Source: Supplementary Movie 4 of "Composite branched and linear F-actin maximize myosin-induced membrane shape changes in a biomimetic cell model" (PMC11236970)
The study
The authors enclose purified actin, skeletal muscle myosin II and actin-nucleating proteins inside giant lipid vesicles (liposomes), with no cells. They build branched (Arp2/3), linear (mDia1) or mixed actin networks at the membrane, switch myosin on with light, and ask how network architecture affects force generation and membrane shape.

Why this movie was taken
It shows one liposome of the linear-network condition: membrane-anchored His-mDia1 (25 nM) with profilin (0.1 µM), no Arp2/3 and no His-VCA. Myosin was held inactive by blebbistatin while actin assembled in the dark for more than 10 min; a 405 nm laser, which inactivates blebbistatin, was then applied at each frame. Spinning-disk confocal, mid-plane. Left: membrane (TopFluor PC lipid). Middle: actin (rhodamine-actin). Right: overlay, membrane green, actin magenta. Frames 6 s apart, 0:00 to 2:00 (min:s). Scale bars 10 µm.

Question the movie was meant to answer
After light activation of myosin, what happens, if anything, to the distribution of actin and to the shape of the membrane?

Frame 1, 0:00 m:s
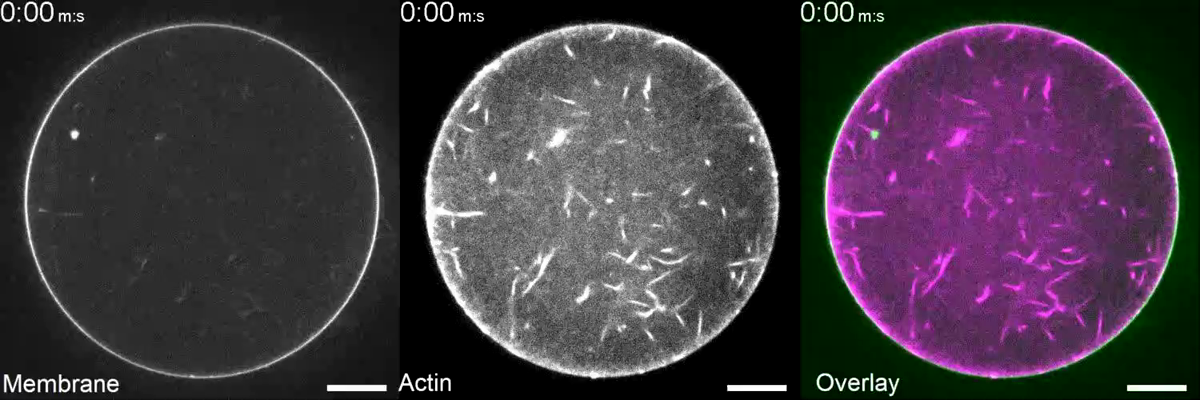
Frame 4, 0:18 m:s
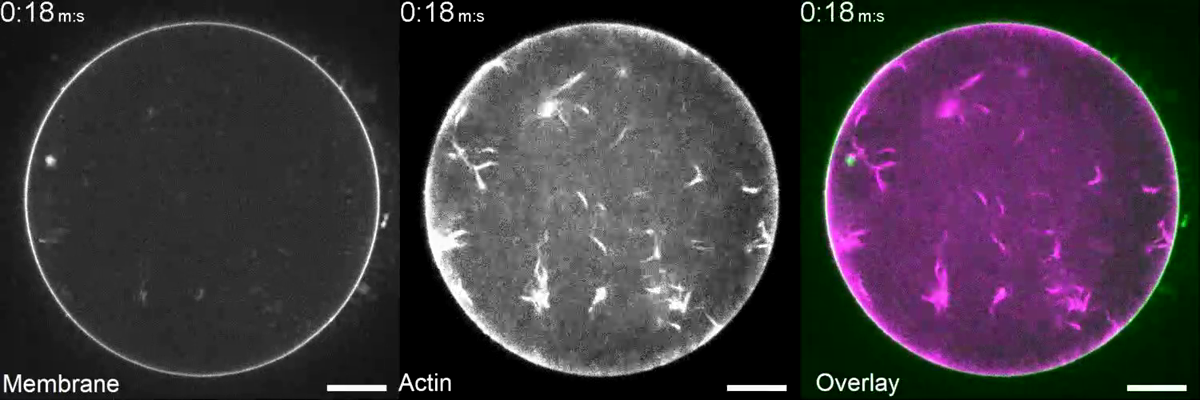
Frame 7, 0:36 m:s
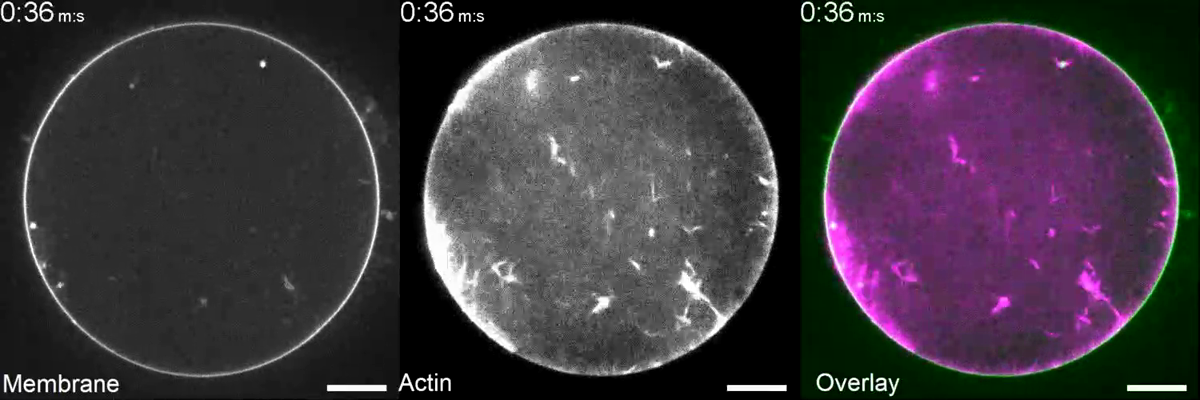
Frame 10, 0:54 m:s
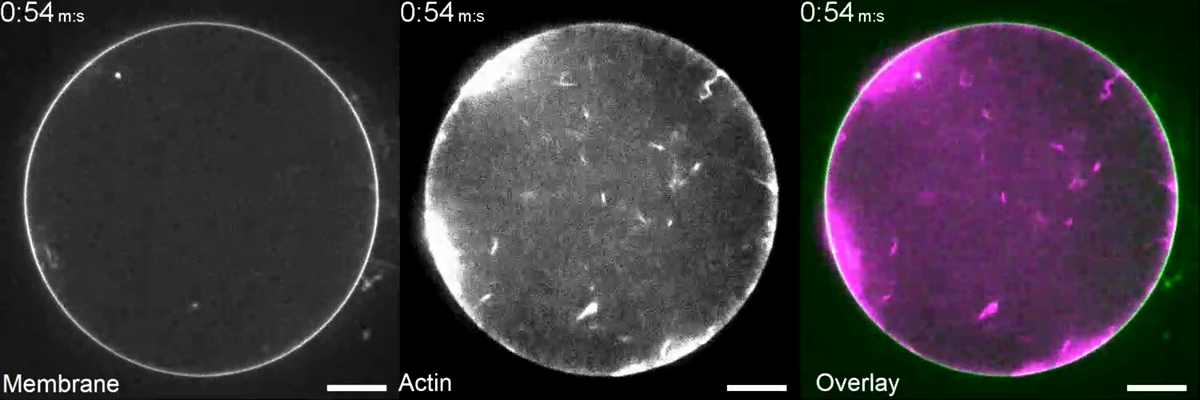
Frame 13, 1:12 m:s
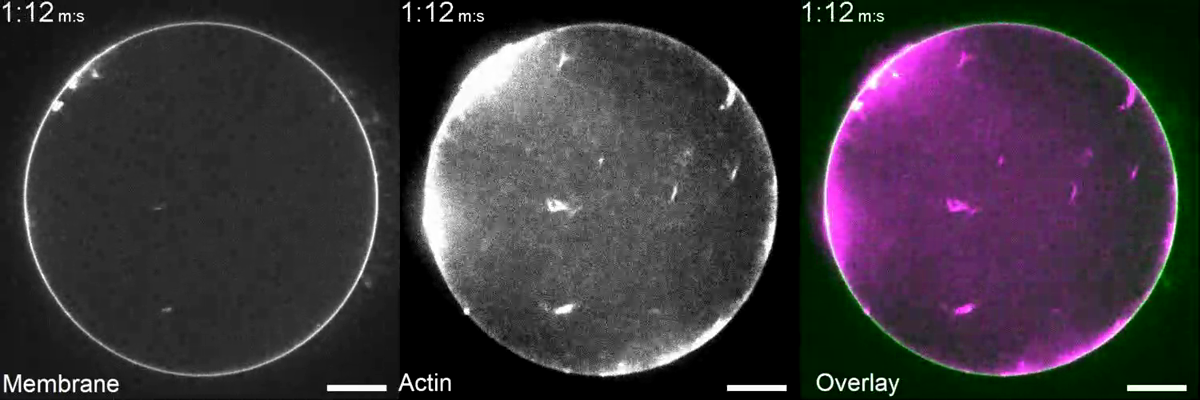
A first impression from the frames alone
Brief submicrometre inward pull of the membrane, then release when the tethered cluster leaves. Seen: a straight strand links the tightening lower-right cluster to the rim at 0:30-0:36. The outline flattens slightly and dips by about 0.3-0.4 µm at 0:42, and is round again at 0:48 when the cluster has left (values from my earlier notes). Inference: an unbranched network can transmit force to the membrane, but the connection fails under load, so a lasting round shape need not mean that no force is made. The pull is close to the outline's measurement noise and occurs once.

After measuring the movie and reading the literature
Actin strand briefly dents membrane, then disappears
In one vesicle containing only unbranched actin, 1 of 14 actin contacts with the wall, a strand joined to a contracting clump, coincides with a point where the wall moves inward by about 0.4 micrometres over 24 seconds and is round again 6 seconds later, when the strand and clump have gone.

First, the limits. This is one event, in one of the two linear-network movies. Of 14 strand-rim contacts tracked in this movie, only one has a dip beyond 100 nm; in the other linear movie none of 9 has a clean one. There is no unactivated linear control, myosin and mDia1 are not imaged, and frames are 6 s apart in one plane. Nothing general about linear networks follows.

The event itself is well resolved. From 0:18 a straight actin strand stands on the lower-right rim and points at a luminal cluster; by 0:36 it visibly joins them. After removal of the resting shape and a free ellipse, the membrane at 47 degrees moves from 0 nm to -27, -62, -93, -147 and -272 nm between 0:18 and 0:42, and is at -22 nm at 0:48. Contour noise is about 15 nm. Relative to the resting shape the dent is about 0.4 µm, so the first reader's depth is right and the worry about noise is not. The strand meets the rim within 3 degrees of the dip. At 0:42 it is still there but thin; at 0:48 it is absent. Membrane brightness and width are normal, so no lipid lump is involved.

An ellipse of the whole contour accompanies the dent and falls from 117 to 7 nm in the same step. It cannot replace the dent, which survives its subtraction. The simplest reading is that the strand carried tension, which was then lost.

Measurements that do not help this reading: the actin-channel edge shows only 28 nm at 0:42; the automated detector misses the strand in that frame; the ellipse falls at 0:36 while the dent grows; the cluster hardly approaches the rim; the cusp shape is clear in two of five frames; and other bundles stay on the rim for 7-8 frames with dips of at most 40-55 nm. A weak dip of up to 83 nm follows a later bundle, so gentle aster bending may exist too.

Seen: coincidence of strand and dent, and their joint disappearance. Untested: that myosin made the tension, and that the link broke under load; it may have swung out of plane.

The paper shows this vesicle only at 0 and 2 minutes (Fig. 2f), calls transmission ineffective, and plots unannotated local dips for one linear liposome (Fig. 3d). Figures 4 and 5 treat linear networks by maximum strain. Bridges that pull clusters to a boundary are known in droplets (PMC7295813), and inward pull and detachment in liposomes (PMC12139798). What is left as new is a single measured strand-rooted dent and its loss in a formin-only vesicle.

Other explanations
1) Whole-contour ellipse, flow or thermal mode: an ellipse is present, but after removing it the cusp is still -300 nm at the strand root; as sole cause 3%. Ellipse and cusp vanish in the same 6 s, so the ellipse may be the vesicle's response to the same tension (inference). 2) Noise, compression or fit bias: five-frame growth, two edge definitions, normal brightness and width argue against; the actin-edge value in frame 8 argues for caution; 2%. 3) Strand and cluster swung out of plane intact while the membrane relaxed: not excluded; 15-20%. 4) Root aster bends the membrane by in-plane contraction, strand a bystander: a bright root patch is present, and the small -83 nm dips at 72-86 deg later are compatible with weak aster bending; but the bright rim actin left at 55-85 deg right after 0:48 has no dent; 12%. 5) Outside debris pushing: it lies at about 20-35 deg and persists; 2%. Chance coincidence of one dip with one of 14 contacts: angular match in four successive frames makes it unlikely, but it was not simulated.

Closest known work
Nearest opened: PMC7295813 (opened by passages): in extract droplets, actomyosin bridges link a cluster to the boundary and pull the cluster outward; laser cutting lets it move back. Same: bridge between contractile cluster and boundary carries tension. Different: droplet not lipid vesicle, extract, boundary dent not reported in the passages read, release by laser. PMC12139798 (opened by passages): purified actomyosin in liposomes; at low coupling the cortex detaches, and bulk bundles can pull inward on the membrane (argued with simulation). Different: alpha-actinin linkers, blebs, no single-strand cusp. PMC11236970 (source, opened). Abstract or listing only: PMC8832490 (actomyosin pulls lipid tubes from outside GUVs), PMC12814769, PMC9669029. Left as new: one strand-rooted, subpixel-measured inward cusp of a lipid membrane with spontaneous loss, in a formin-only network.

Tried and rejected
Ellipse-only explanation (modes 0-2 removed; cusp stays). Lipid-lump bias (brightness and width normal). Generality: strand detector over both linear movies found 1 of 14 and 0 of 9 tracks with a clean dip beyond 100 nm; so my earlier wording of a 'sequence of grip and release events' is withdrawn. Actin-channel edge as an independent contour: saturated rim glow, disagrees in frame 8. Cluster recoil: a similar clump lies about 19 µm higher in frame 9, identity not established. Anchor tracking impossible, mDia1 unlabelled.

